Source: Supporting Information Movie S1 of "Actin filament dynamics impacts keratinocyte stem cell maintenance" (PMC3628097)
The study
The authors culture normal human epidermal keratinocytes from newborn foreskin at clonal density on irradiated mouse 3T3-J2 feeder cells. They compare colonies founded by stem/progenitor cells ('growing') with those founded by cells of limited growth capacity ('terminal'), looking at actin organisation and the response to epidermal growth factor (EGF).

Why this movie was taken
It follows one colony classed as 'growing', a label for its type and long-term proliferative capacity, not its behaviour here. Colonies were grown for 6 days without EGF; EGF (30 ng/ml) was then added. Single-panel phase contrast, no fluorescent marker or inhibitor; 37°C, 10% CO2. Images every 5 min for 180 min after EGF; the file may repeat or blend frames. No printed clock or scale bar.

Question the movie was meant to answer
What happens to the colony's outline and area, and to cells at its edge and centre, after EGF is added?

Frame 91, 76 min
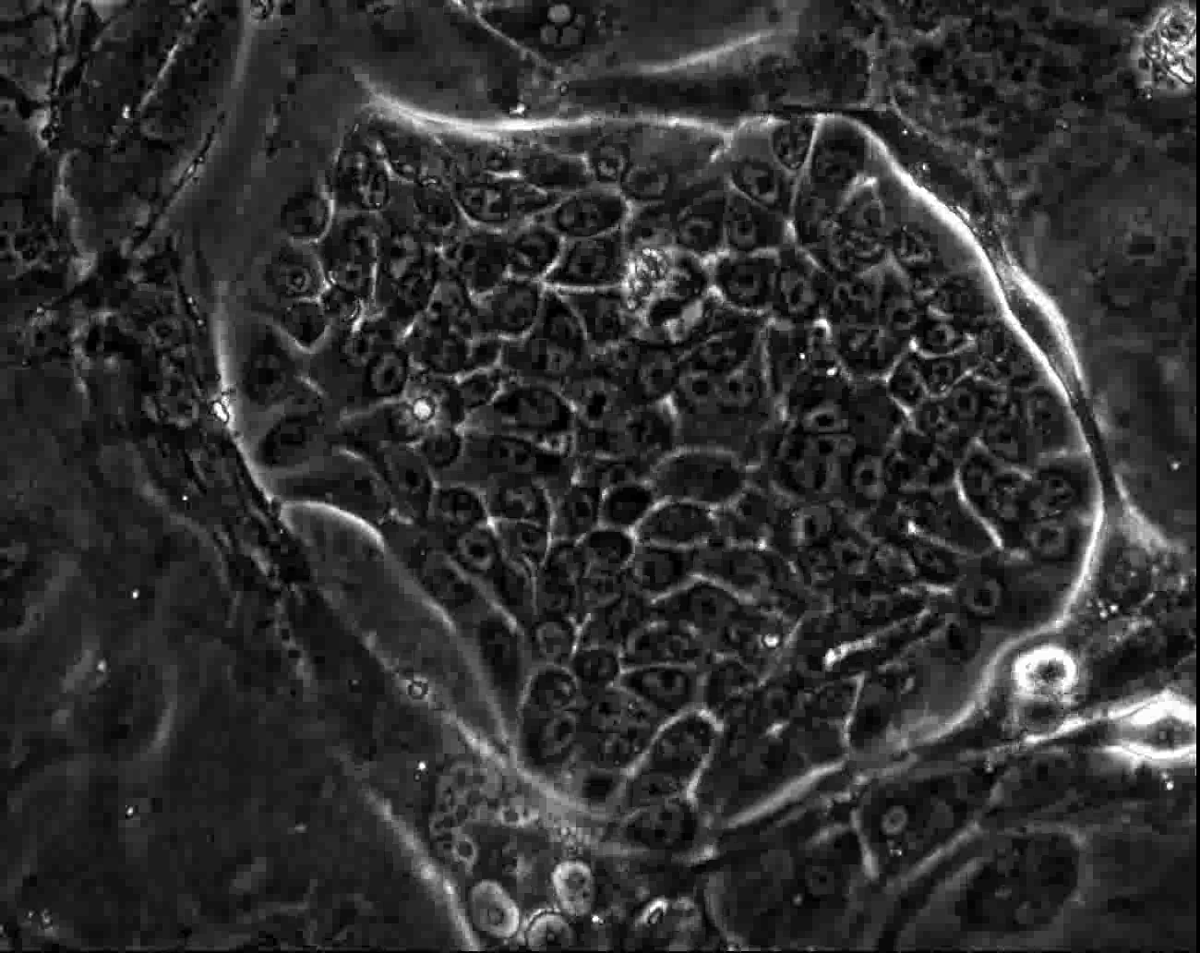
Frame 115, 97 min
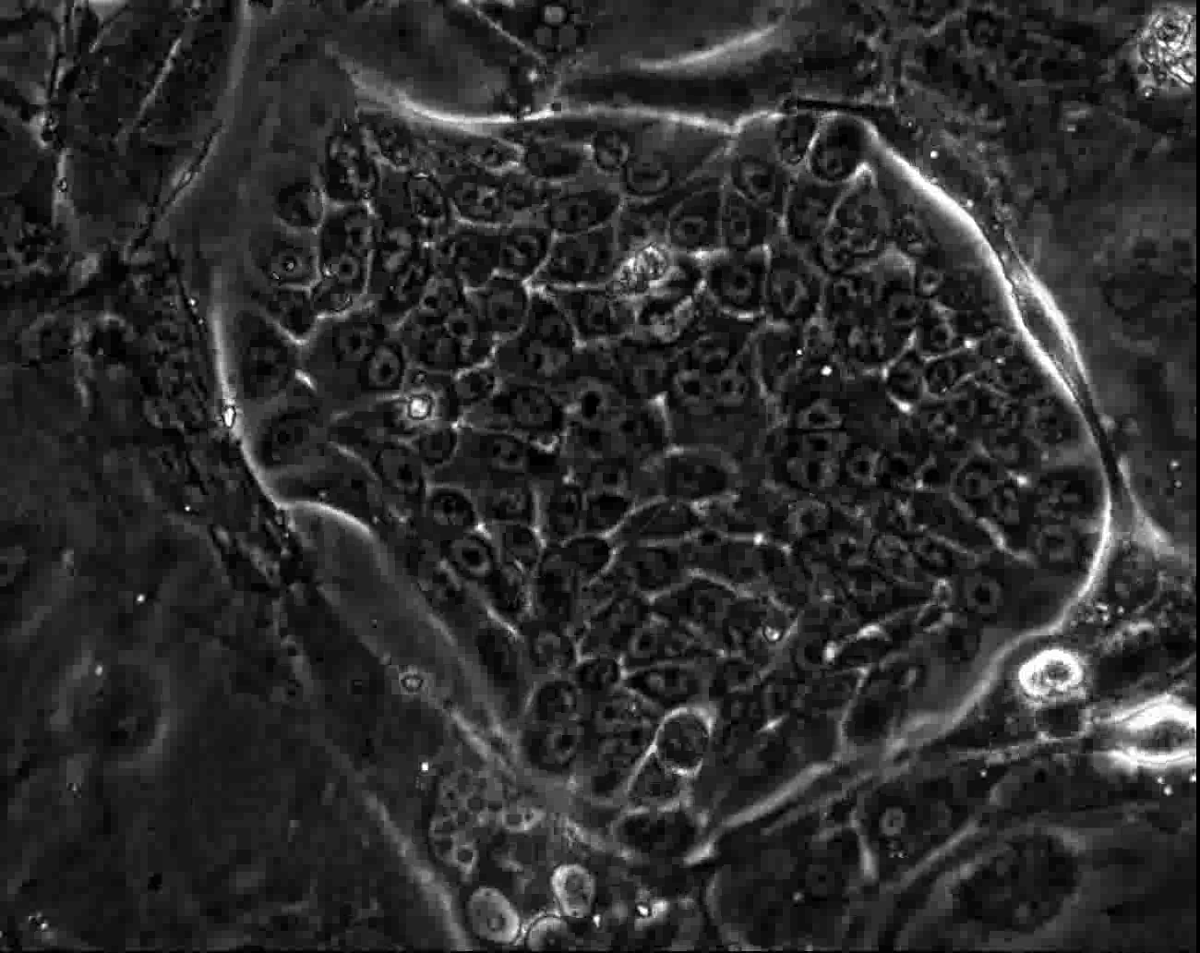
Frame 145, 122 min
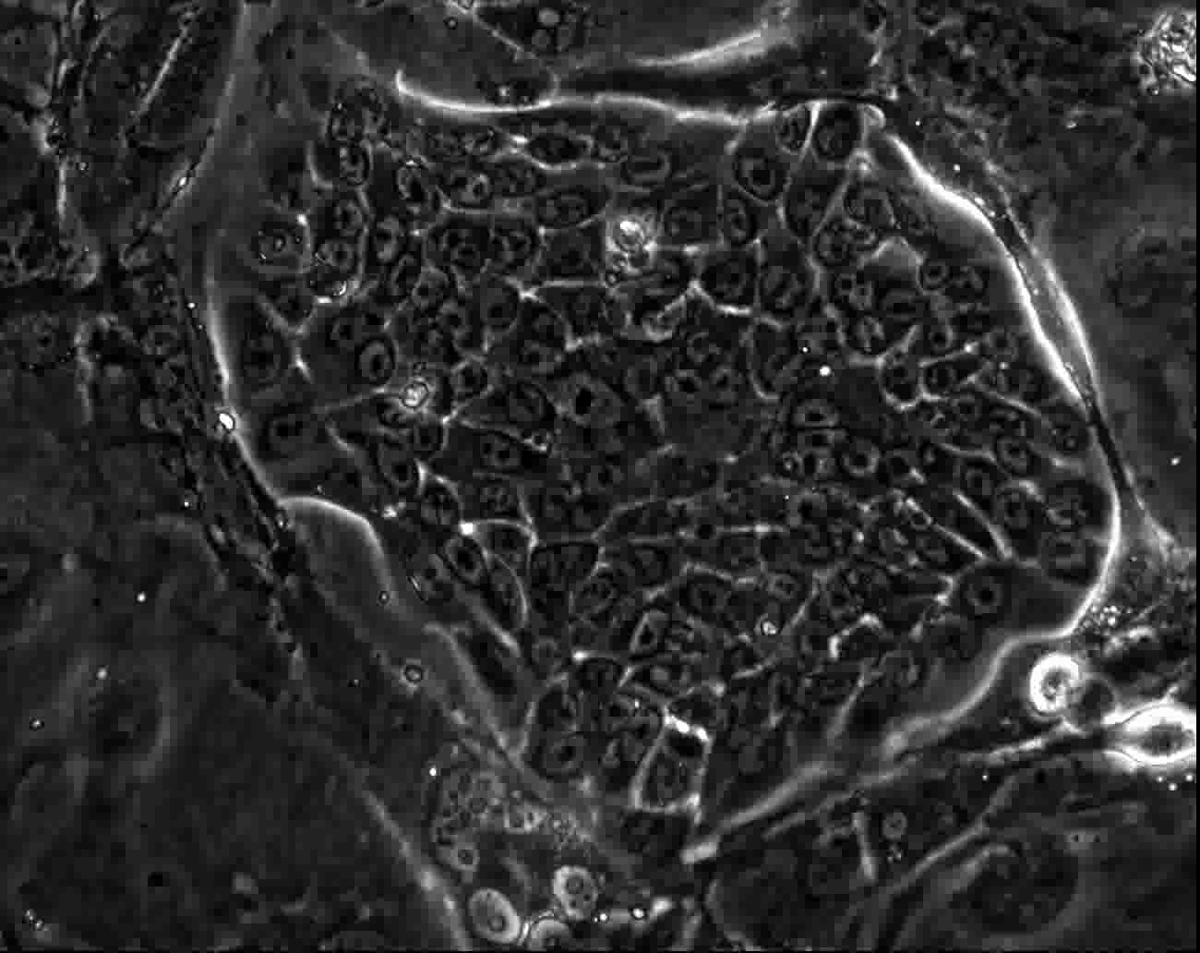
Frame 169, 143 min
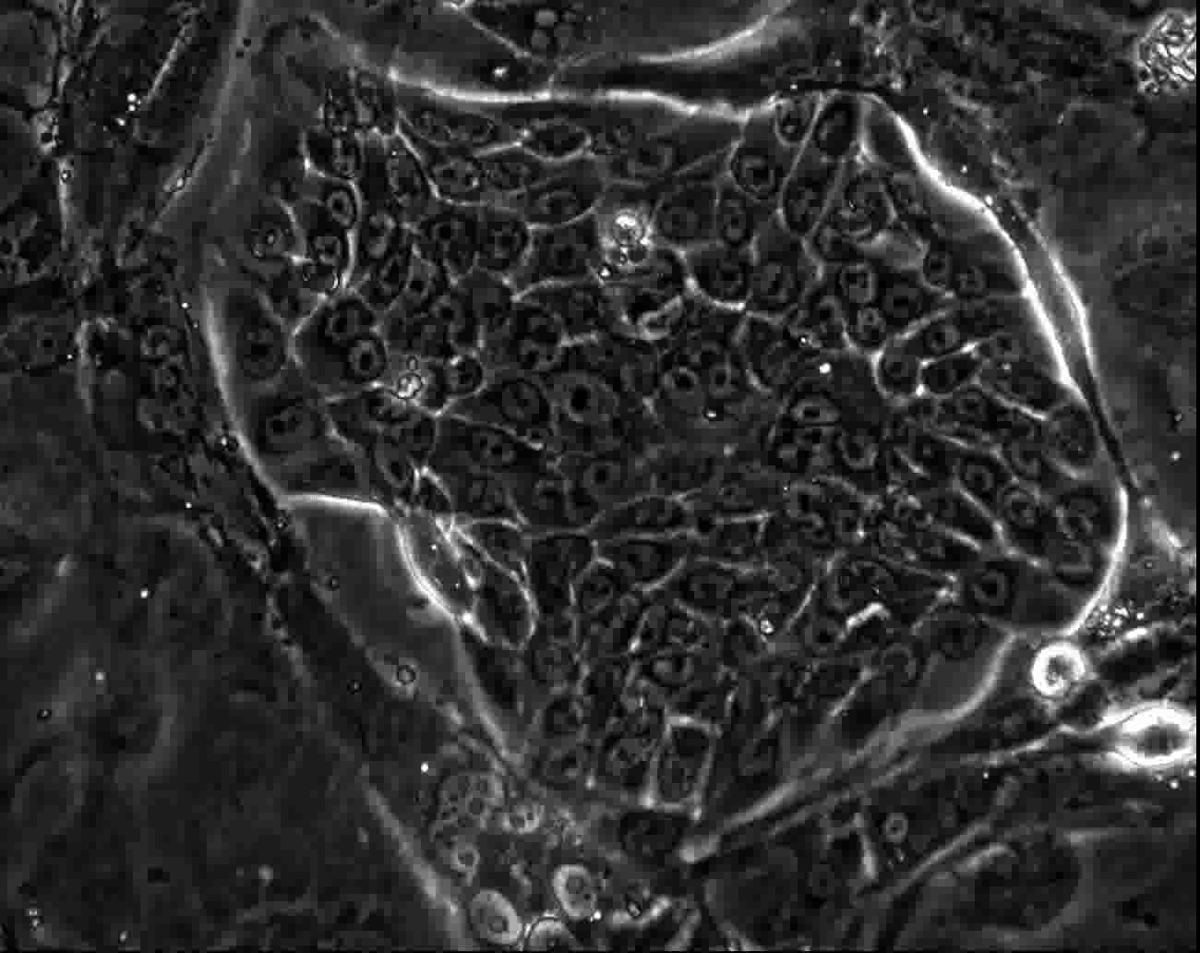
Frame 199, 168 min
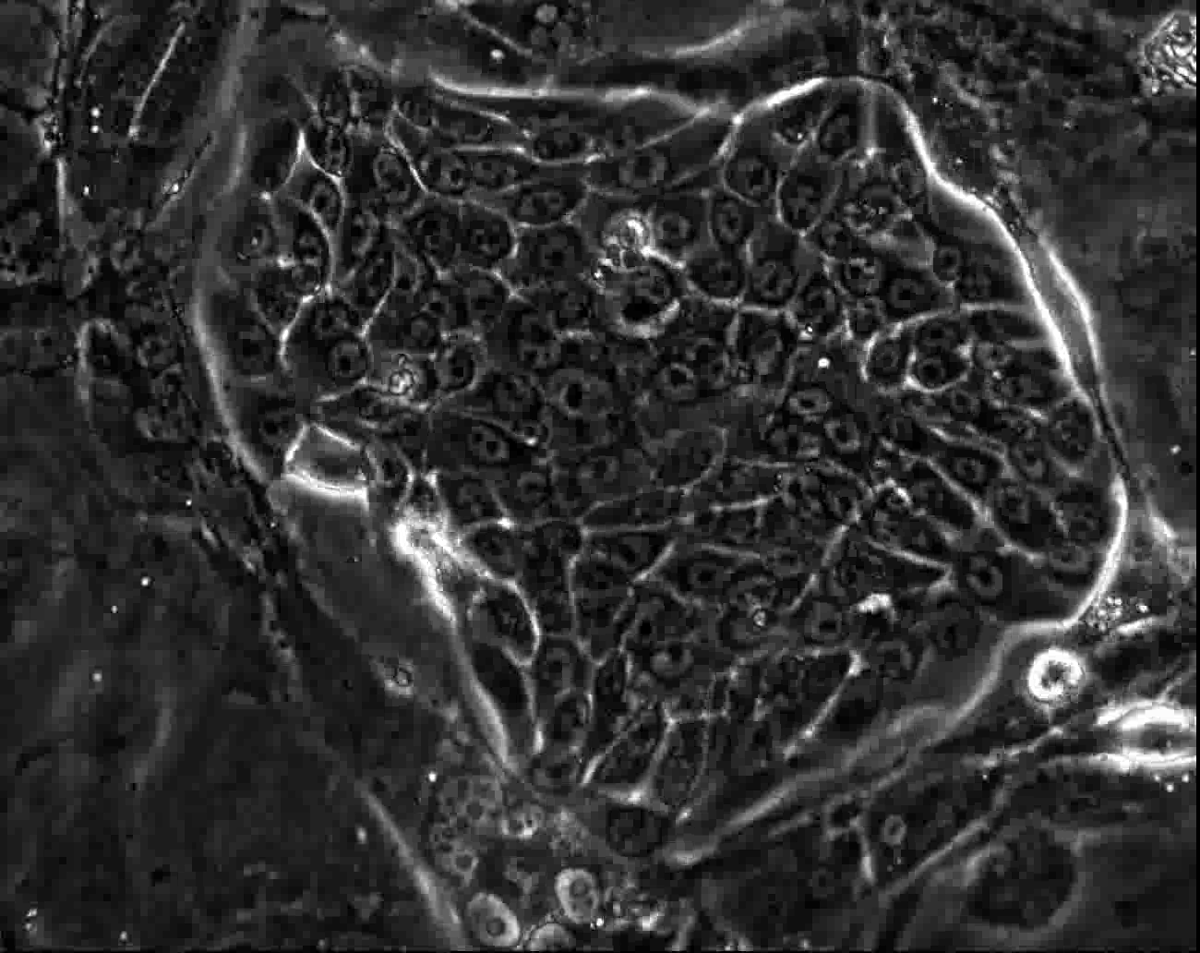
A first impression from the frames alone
Bright, creased cell borders gather behind the lower-left edge before its lamella snaps back. The notes treat the 133-138 min retraction as abrupt. In the whole-colony frames, short bright points and oblique bright borders already build up just behind this edge from about 113-118 min, when the lamella is still extended. They become denser until the edge gives way. This order suggests that interior cells contracted or thickened first, loading the edge until its grip failed. The reverse order, with the edge failing and neighbours then crowding, is less likely. The timing comes from the frames; tension and adhesion failure are inferred. Early mitotic rounding of the cell that later balls up is a competing cause.

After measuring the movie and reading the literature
Brighter cell borders precede one edge cell's rounding
In one skin-cell colony, cell borders behind one edge brighten for about 30 minutes before an edge cell balls up, but borders also brighten behind an edge that keeps advancing, and the cells behind do not shrink or pull inward first.

Two limits come first. Phase contrast cannot show tension or adhesion loss, and this is one clear event in one colony. Movie S2 has no baseline for a test, and a second rounding in the main movie is equivocal.

After EGF the keratinocyte colony spreads. Late in the movie one cell at the lower-left margin pulls in and balls up. The first reader saw bright borders gather behind that edge beforehand and proposed that interior cells contracted until the edge let go.

The timing holds in part. In the 36 distinct images, bright-border area behind the edge rises from 2.4% to about 10% over img 18-26, before the snap between frames 162 and 168. On a non-overlapping rim grid this window ranks first of 15, with a 3.3-fold rise against at most 1.9-fold elsewhere. It is also a recovery, since the same box was 9.4% at img 10, and a slightly different box rises only modestly.

Brightening is not confined to the retracting edge: 12 of 15 rim windows brighten, the right rim next most, while that edge advances steadily. The rise there is comparable in absolute terms with free placement but smaller in fold. Feeder texture also recovers, so imaging contributes.

The contraction step fails its test. Optical flow, checked against an imposed shrink, shows cells behind the edge moving outward in 13 of 13 steps and changing area by +1.1% and +5.2% over img 18-26. Shrinkage appears only in the snap interval. The well-tracked junction pair spreads from 66 to 71 px; a noisier pair shortens. Meanwhile the edge cell's own margin stops advancing at img 22, creeps back and brightens before the jump in the one clean slice. The strongest creasing comes with and after the jump.

I favour wider repacking and contrast change, strongest here, with retraction and rounding of one edge cell that then distorts its neighbours. Against this, brightening begins one or two images before the edge turns, and the window behind it spreads less than six of seven other rim windows, so outward crowding stays open. Mitosis is possible but no plate or daughters are resolved. Cause is untested throughout.

The source paper describes only outward migration and central flattening; Figs 1, 2, S2 and S5 do not show this event. The nearest opened paper reports edge cells retracting and rounding in confined aggregates. What is left is one unrepeated border-brightening that precedes a retraction, with no shown link.

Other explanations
1. Outward crowding, about 25%: cells flow outward behind a partly blocked edge, thickening borders and helping displace the edge cell. For: target spreads less than most rim windows and ranks first in brightening; in slice (385,560) an inner border moves about 65 px outward, the edge about 35 px (by eye). Against: no net compression before the snap (+1.1 %, +5.2 %); in slice (410,600) both move about 53-55 px; cell density not counted.
2. Interior cells contract first and load the edge (first reader), about 8%. For: brightening precedes the snap and ranks 1st of 15. Against: outward motion in 13 of 13 steps, no net area loss before the snap, no A-B shortening, brightening behind an advancing edge. Contraction balanced by stretching is not excluded.
3. Early mitotic rounding of the edge cell, about 10%. For: bright sphere for about 20 min; another rim cell appears to finish dividing at 0-20 min. Against: nucleus looks interphase at img 24-26, no plate or daughters resolved, ball becomes a crumpled patch by img 34-35. 5-min sampling and compression limit this.
4. Focus, lighting or codec artefact alone, about 7%. For: mean-level step and feeder contrast recovery. Against: rise differs strongly between windows, and 3 of 15 fall.

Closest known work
Nearest: PMC11285874 (opened, passages): cells at the boundary of confined aggregates protrude, retract, round up out of plane and move inward. Same: edge retraction with rounding where spreading is limited. Differs: aggregates on micropatterns with traction measured; no border-brightening precursor in the passages read. Left as new: only one instance of border brightening before such a retraction in an EGF-treated keratinocyte colony, without demonstrated link.
PMC3628097 (source, opened): same movie; event not described.
PMC4910015 (opened, passages): RhoA-dependent edge retraction in mitotic rounding; here mitosis is not shown.
PMC8942371 (opened, passages): high RhoA-GTP before retraction, within a cell and on a seconds scale; no neighbours.
PMC6635457 (opened, passages): ERK/RSK-myosin control of protrusion and retraction in single cells.
PMC6904747 (opened, passages): keratinocyte colony motion analysis; no edge retraction in passages found.

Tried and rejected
My first draft said borders brighten 'just as much' behind a non-retracting edge. The non-overlapping grid does not bear that out: the target is 1st of 15 and the right rim second and third, so the claim is narrowed. Sector analysis: lower-left sector 3.0 to 9.1 % over img 18-25. Ratio to core rose 0.89 to 1.04 by img 22, then 0.96-0.98 to the snap. Edge slices (395,585), (410,600) and right-edge rows y=460 and 480 tracked poorly and were not used. Junctions C and D were noisy (C-D 72 to 63 px over img 18-26, B-C 58 to 66); C-D is the one spacing that shortens. One non-snapping rim window (330,330) did contract, -2.4 % over img 18-26; the second rounding cell lies nearby, below it. Windows share one colony, so ranks are descriptive, not p-values. No rigid drift correction: feeder ROIs move differently.

